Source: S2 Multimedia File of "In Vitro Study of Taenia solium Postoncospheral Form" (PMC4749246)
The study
The authors grow the pork tapeworm Taenia solium in culture, starting from activated oncospheres (the larvae released from eggs) placed on mammalian feeder cells. They study the postoncospheral (PO) form, the stage between the oncosphere and the cysticercus (a fluid-filled cyst with a scolex), looking at its morphology and antigenic proteins at 15, 30 and 60 days.

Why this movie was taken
It is part of the description of living PO forms at the three ages; this one is the 30 day form. For the morphology work, parasites were grown on monolayers of HCT-8 human intestinal cells, and free-floating ones were moved to fresh monolayers every three days. One parasite is seen in a single round microscope field with a black surround. The image looks like transmitted light, with no stain or fluorescent marker mentioned; cultures were inspected with an inverted microscope, but the setup for this movie is not stated. No scale bar, clock or frame interval is given, and many frames are duplicates.

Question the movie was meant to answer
Does a 30 day PO form move, and if so, how does its body shape change and where?

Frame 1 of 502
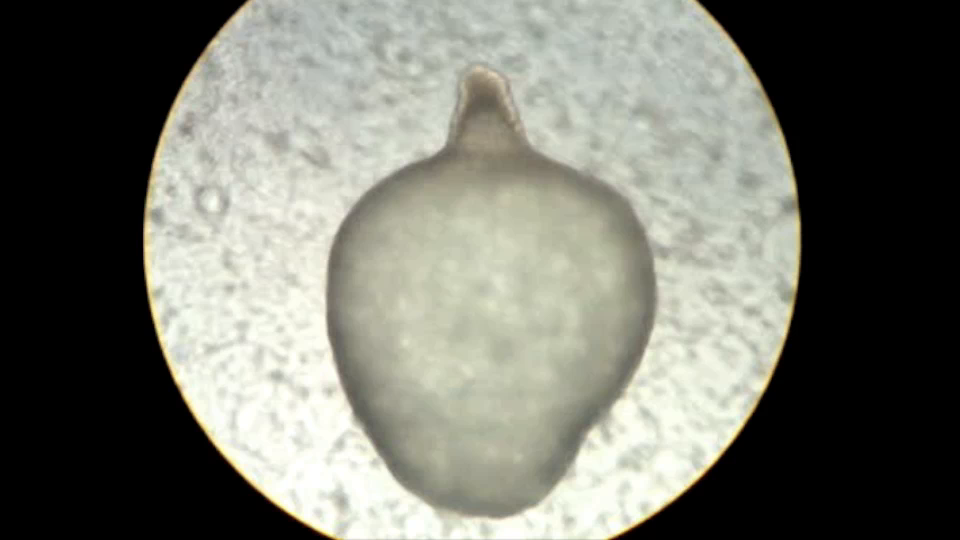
This is a 30 day postoncospheral form of *Taenia solium*, an oncosphere that has grown into a small bladder, the stage that comes before a cysticercus. In the *T. solium* larva generally, the bladder wall takes up nutrients through its tegument [PMC9589157] and contains muscle fibres [PMC8016263], and it encloses fluid. With no skeleton, such an animal moves hydrostatically: muscle squeezes one region and the fluid bulges another. The movie asks whether this parasite already does that, and where along its body.

Here the bladder is broad and smoothly rounded, its paler centre and darker rim fitting a thin wall around a translucent interior, seen edge-on at the margin. One pole is drawn into a narrow, blunt projection with a dense core and a paler border, so tissue is probably thicker or more folded there. In another culture study, 30 day forms typically made a protuberance at one end [PMC6435196], so this is probably normal anatomy. It may be the future scolex end, but that study saw no scolex in *T. solium* cultures, and no suckers or hooks are visible here, so I would not assign it yet. The opposite pole tapers, with a shallow indentation on one flank that could be local muscle contraction or simply resting shape. The grainy, out-of-focus background is probably the HCT-8 monolayer. The intact outline suggests a sound bladder, but one frame cannot show movement.

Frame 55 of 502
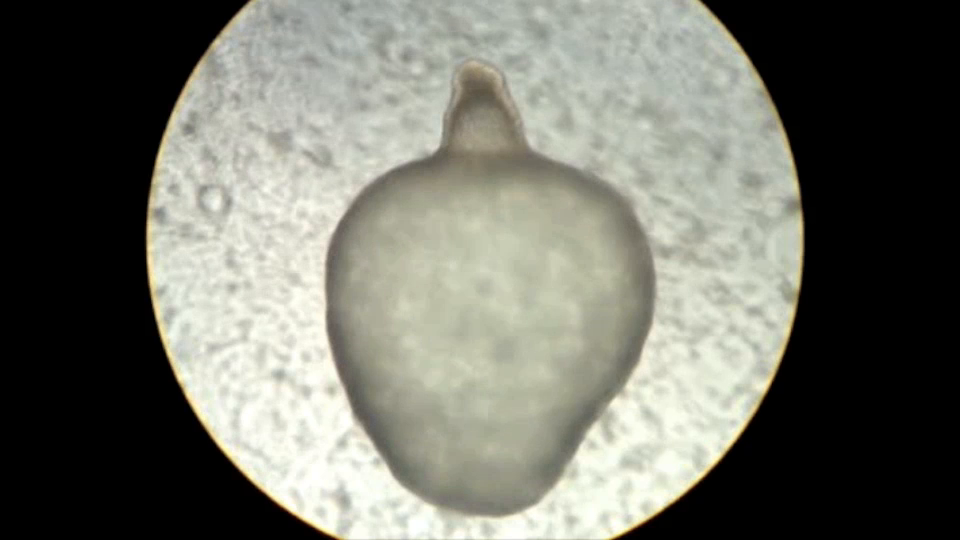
The parasite is moving, mainly at the pole with the projection. The projection's base gradually widens, its tip extends slightly and leans to one side, and its junction with the bladder becomes a sharper shoulder. The tip shifts against the small drift of the background, so this is the animal's own movement. Meanwhile the main bladder keeps almost the same width, and its opposite pole stays put.

Inside the projection, the dense zone retreats toward the tip as a paler core opens behind it. The earlier dense core was therefore at least partly a contracted or folded state, not simply fixed thick tissue. Muscle in the projection's wall is probably relaxing while bladder fluid pushes in, although soft tissue sliding forward or a slight tilt could look similar. The flank indentation is also somewhat shallower, which favours a local contraction easing over a permanent resting shape. The smooth, gradual change suggests slow muscle tone rather than a twitch.

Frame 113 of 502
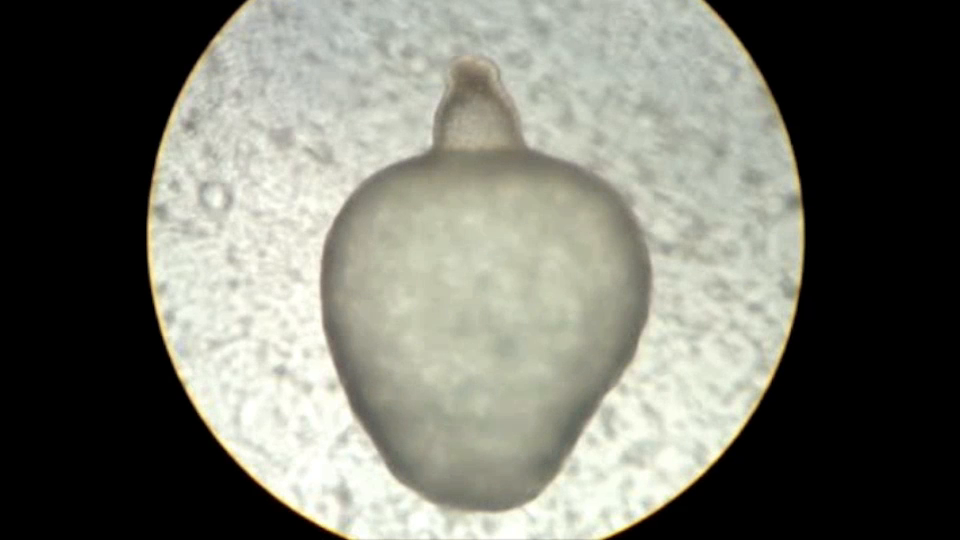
The projection keeps changing shape and also lengthens slightly, by about a twentieth. Its lower part fills out into a rounded sleeve, and its tip narrows into a small knob above a slight waist. The dense tissue is now packed into that knob and waist, while the pale core below has broadened. This fits wall muscle relaxing near the base while a ring of muscle at the waist stays tight or tightens, so that fluid pressure bows out only the softer part. That mechanism is inferred, since no fibres or flow are visible, and tissue sliding inside could look the same. The knob might be an early scolex region, but no suckers or hooks show.

The flank indentation flattens further, which again favours an easing contraction. The bladder keeps its width. Its forward shift is shared with the drifting monolayer, so it is not the animal's own, but both flanks and the tip also slip sideways across the monolayer by one or two hundredths of the bladder's width. The parasite is therefore not firmly anchored, and that slip could be passive drift rather than crawling.

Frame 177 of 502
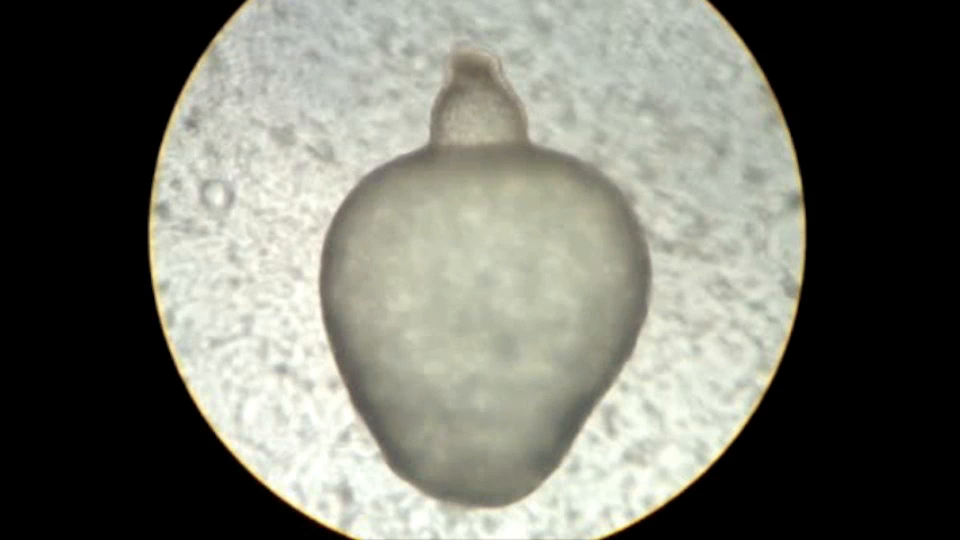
The parasite continues the same slow reshaping at its projection while the bladder holds its form. The lower sleeve widens by nearly a tenth, joining the bladder across a broader base, while the projection gains only a few hundredths in length. This fits wall muscle still easing there, so fluid pressure swells the sleeve outward. The tip remains narrow and dense, but its rounded knob is less distinct and one side of the waist now slopes more smoothly into the sleeve. The proposed ring of tight muscle is therefore probably uneven or partly relaxing, although a slight turn of the tip could also soften the waist.

The bladder's width is unchanged, and the opposite pole looks slightly rounder. The whole animal edges toward its projection end, beyond a small drift of the background, and the tip advances about twice as far as the opposite pole. That fits a small elongation plus a slide of the whole body that could be passive; with no visible grip or passing wave of contraction, I would not call it crawling.

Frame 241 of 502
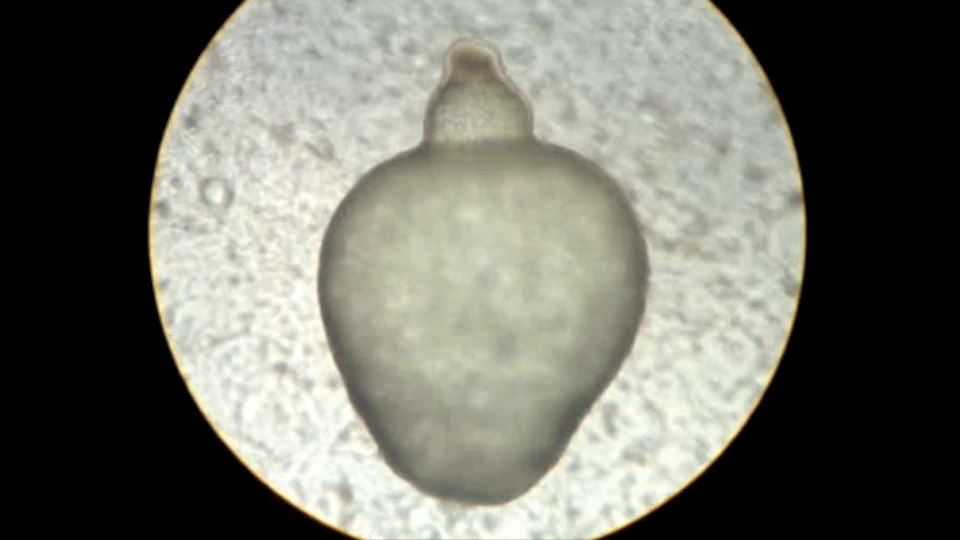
The parasite is still inflating its projection, which now widens without lengthening. The sleeve broadens steadily by roughly a seventh, without pulses. The dense tip advances a little more than the opposite pole, but only because the base it stands on rises with it, as the forward wall of the bladder domes outward. Widening at constant length is informative: a part of fixed volume should shorten as it widens, so the sleeve has probably taken in fluid or tissue from the bladder. The bladder's unchanged width does not contradict this, because the sleeve is so small that filling it would cost the bladder less than a hundredth of its volume. A slight tilt could add to the apparent growth.

The tip becomes a smoother, rounder cap, with dense tissue still gathered in it and just below. That end has therefore kept its tone or thicker tissue while the base yields. The bladder's shoulders slope up more gently into the sleeve, as if adjoining wall is being drawn in. No suckers or hooks show.

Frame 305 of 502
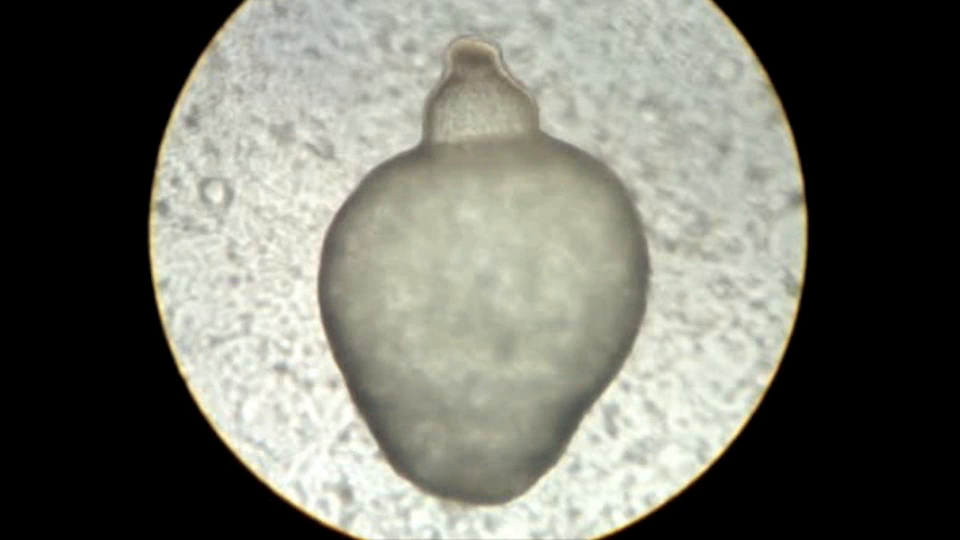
The parasite's reshaping now spreads from the projection into the bladder wall beside it. Both shoulders gradually lose their rounded bulge and become straighter slopes, while the bladder's widest part and opposite pole stay in place. Muscle in the shoulders is probably tightening and pressing a little fluid into the sleeve, which still widens slightly as the tip is carried forward on its rising base. This adds a possible active squeeze to the earlier picture of a yielding sleeve wall. Alternatively, the advancing projection may simply be pulling the adjoining wall taut, although it gains no length of its own, and outlines alone cannot separate the two.

The response is uneven: the sleeve bulges mainly on one flank, where the bladder wall also rises to meet it, so wall tension probably differs around the circumference, though a slight turn could contribute. The dense tip stays narrow, its cap a little more distinct above the waist, so that end still resists filling. With the opposite pole fixed, this remains local shape change rather than crawling.

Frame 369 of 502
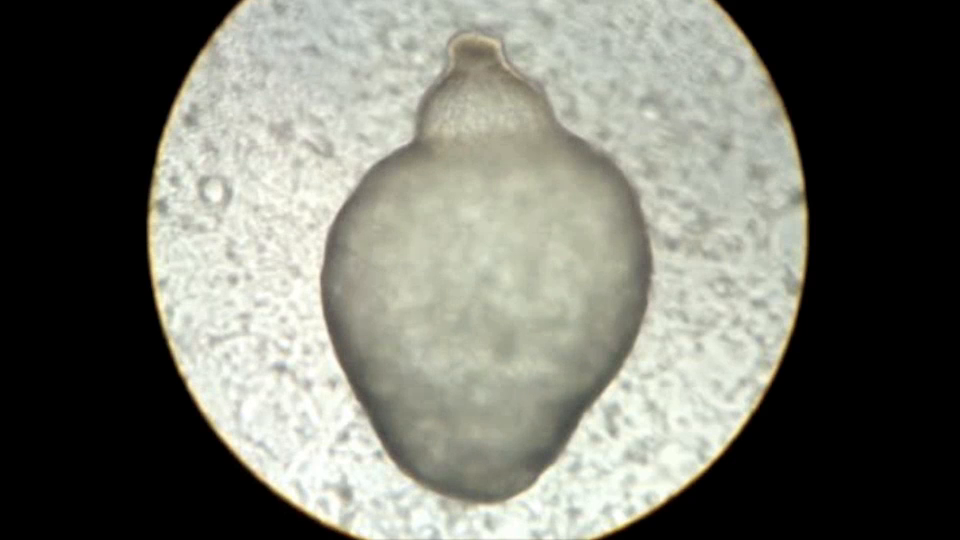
The parasite is widening its sleeve faster than in the previous interval, turning it from a near-cylinder into a dome about a fifth broader. The tip advances only slightly and the knob keeps its width, so its waist now looks sharper. A fine grain in the sleeve wall moves with the animal and spreads apart sideways by about a seventh, so the wall is being stretched rather than only unfolded. Because the outline broadens more than the grain spreads, the sleeve has probably also taken in some bladder wall at its base. Wall muscle around the sleeve is probably relaxing under fluid pressure, while the tip stays contracted or is simply thicker and stiffer.

The crease between sleeve and bladder opens on both flanks: on one it is now a wide, shallow bend, while on the other it stays clear. Wall tension therefore still seems to differ around the base, though a slight turn could add to this. The shoulders slope more steeply with hardly any tip advance, which weakens the idea that the tip pulls them taut. Shoulder muscle tightening, or the spreading base reshaping the adjoining wall, fits better.

The bladder's greatest width and length barely change, but a faint notch appears on one flank near the opposite pole. The movement remains regional, and no muscle fibres can be resolved.

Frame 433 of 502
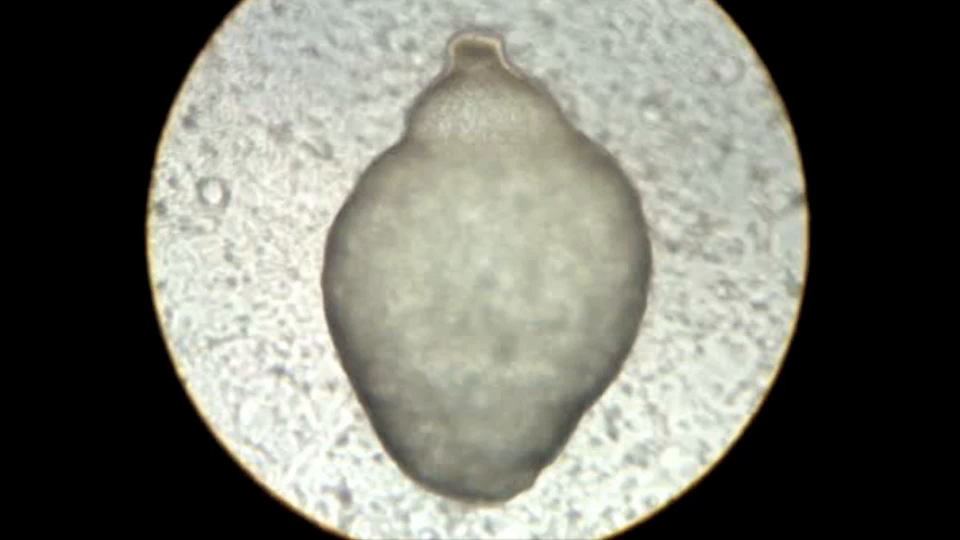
The parasite is still letting its sleeve spread, and bladder shoulder now seems to be merging into it. The sleeve's base widens steadily by about another sixth, while the tip advances almost not at all and the narrow, dense knob keeps its size. The result is a low, broad cone in place of the dome, so the softening is probably spreading from the sleeve into the adjoining wall while muscle or thick tissue still restrains the tip. The crease between sleeve and bladder moves outward and grows shallower on both flanks; on the smoother flank only a faint bend is left. Spreading relaxation fits this, but shoulder muscle pressing fluid forward could produce the same outline.

The bladder's greatest width and length hold steady. Near the opposite pole, a small notch on one flank becomes slightly sharper, possibly a weak local contraction or just a fold turning into profile. No wave links the two ends, so this is still regional reshaping, not crawling.

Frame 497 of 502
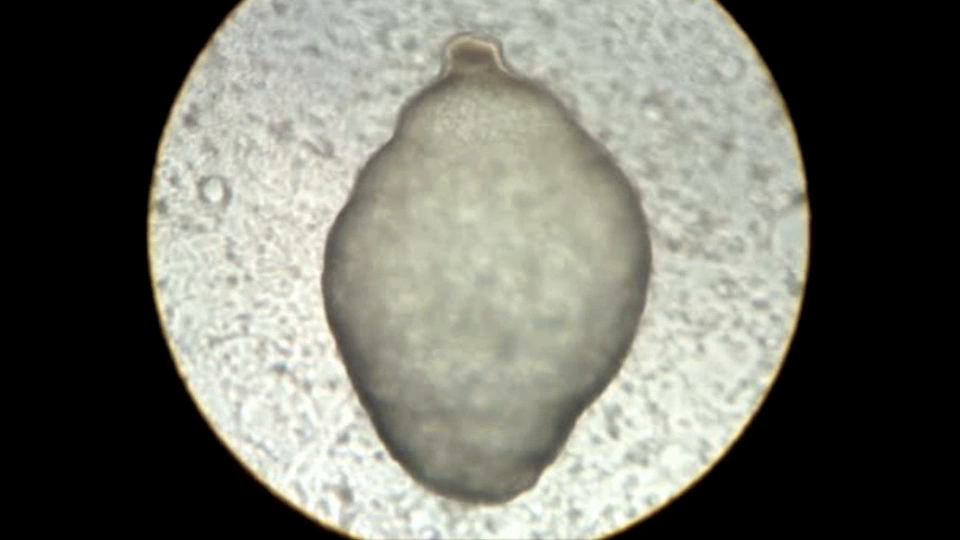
The parasite is drawing its bladder shoulder into the same continuous slope as the sleeve, so the projection is now little more than a small dense knob on a broad cone. The sleeve's base keeps widening gradually, by about a tenth, but the tip now reverses: it draws back toward the bladder by about a tenth of the knob's width and leans slightly to one side. It gives up roughly a fifth of the ground it had gained since the movie began. Lengthwise muscle in the projection may be shortening, or the cap may simply settle as the wall beneath it spreads; a slight tilt could look similar.

On one flank, the shoulder below the crease goes from rounded to nearly straight and slightly wavy, ending in a faint corner near the bladder's widest part. Wall that was merely relaxing under fluid pressure should bulge, so this flattening favours shoulder muscle tightening and pressing fluid toward the softer sleeve. That weakens my earlier preference for relaxation spreading into the shoulder, though a locally slack wall or slight turn could look similar.

A shallow indentation on the opposite flank, toward the far pole, also deepens slightly, possibly another weak contraction. Greatest width and the far pole hold steady. The 30 day form therefore moves by slow, regional reshaping, strongest around its projection, with no crawling seen.

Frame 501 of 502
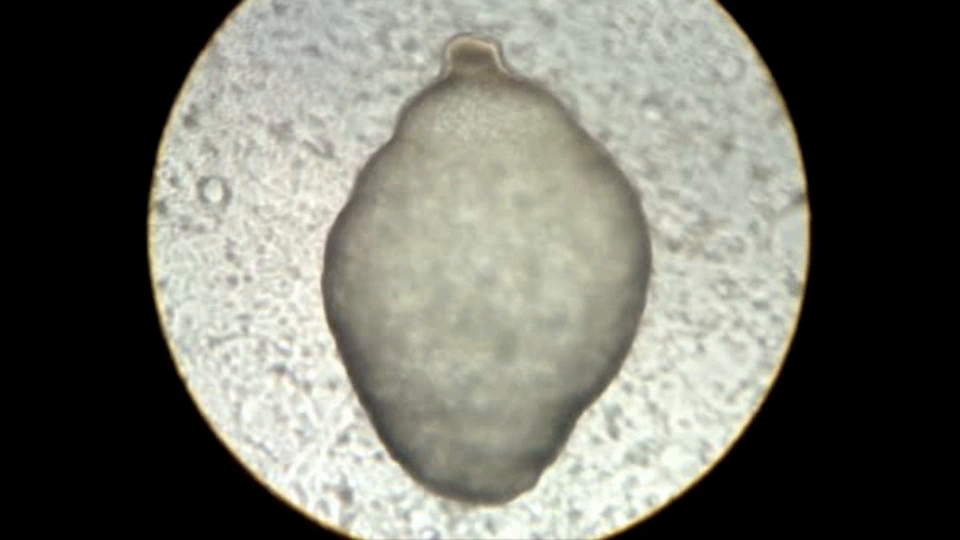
The parasite does not visibly change over these last four frames: the small dense knob, the broad cone beneath it, the straightened shoulder and both poles hold their shape. The bladder moves no more than the background does. The absence of a twitch or sudden recoil fits the slow muscle tone inferred earlier, but the interval is too short, and duplicate frames too common, to say that the reshaping has stopped.

The movie therefore ends with the sleeve still spread and its tip still narrow and slightly drawn back from its furthest reach. The animal has not returned to its starting shape, so this record shows one slow, continuous spreading of the sleeve, with only the start of a reversal at the tip, rather than a full cycle of contraction and relaxation. Whether shoulder muscle is actively holding the cone or the softened wall is simply resting there remains unresolved.

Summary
This 30 day form is a soft bladder, probably a muscular wall around fluid, that changes shape as a hydrostat: wall tension in one region sets where the contents bulge. Time can be given only by frame number. At frame 1, the bladder carries a narrow projection with a dense core. By frame 113, the projection's base has filled into a pale sleeve beneath a dense, narrow knob, and a flank indentation has flattened. The projection lengthens by about a sixth, nearly all before frame 177; after that the sleeve mainly widens. By frame 305, it is uneven around its circumference, and the bladder shoulders have begun to straighten. By frame 433, the sleeve has spread into a broad cone, about twice its starting width, while the knob stays narrow. From then to frame 501 one shoulder slopes almost straight into the cone, and the tip draws back by about a fifth of its earlier advance. The bladder's greatest width hardly changes. Relaxation of the sleeve wall, with shoulder muscle probably pressing fluid forward, explains this best, but neither muscle nor flow was seen. The mottling inside the bladder moves with the monolayer, so it is probably the cells seen through a translucent body and cannot report flow.

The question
Yes, this 30 day form moves by slowly reshaping its body, mainly at the projection and adjoining shoulders. Frames 1, 113 and 305 show the sleeve filling, and frames 305, 433 and 501 show it spreading into the bladder outline. Smaller changes occur on the flanks near the opposite pole. The whole animal shifts only slightly beyond the drift of the background, with no visible grip or travelling wave, so crawling is not shown. The paper's 15 day movie also shows regional reshaping, a waist narrowing while one end swells. This movie answers whether and where shape changes clearly, but only partly answers how: speed cannot be measured without a clock or scale, tilt may contribute, and one parasite cannot represent the age group.

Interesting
1. The knob stays narrow while the sleeve below it spreads (frames 113–501), then draws back slightly (frames 433–501). It may be stiffer tissue or an early scolex region. In another study, 30 day forms typically had a protuberance at one end, but *T. solium* made no scolex in culture [PMC6435196]. Confidence is high for the difference, low for its identity. Phalloidin staining, sections and scolex-marker expression would test it.

2. The shoulders flatten as the sleeve widens (frames 305–501), suggesting neighbouring wall regions with opposite muscle tone. Grain in the sleeve wall spreads sideways by about a seventh between frames 305 and 369, while the outline broadens by a fifth, so the wall stretches and probably also takes in bladder wall. In another tapeworm larva, circular and longitudinal fibres form a grid under the tegument [PMC10614006], which could allow such local control. Confidence is moderate. Tracking beads on the tegument would separate shortening from passive stretch, and muscle-relaxing drugs should abolish an active squeeze.

3. The flank indentation present at frame 1 flattens by frame 113 and returns, shallower, at much the same distance from the pole by frame 501. The site may be a recurrent contraction zone or a fixed fold turning into profile. Flank dents also come and go in the paper's 60 day movie, though those bladders may be rolling. Confidence is low to moderate. Longer, timed recordings from two angles, followed by muscle staining of the same animal, would distinguish them.

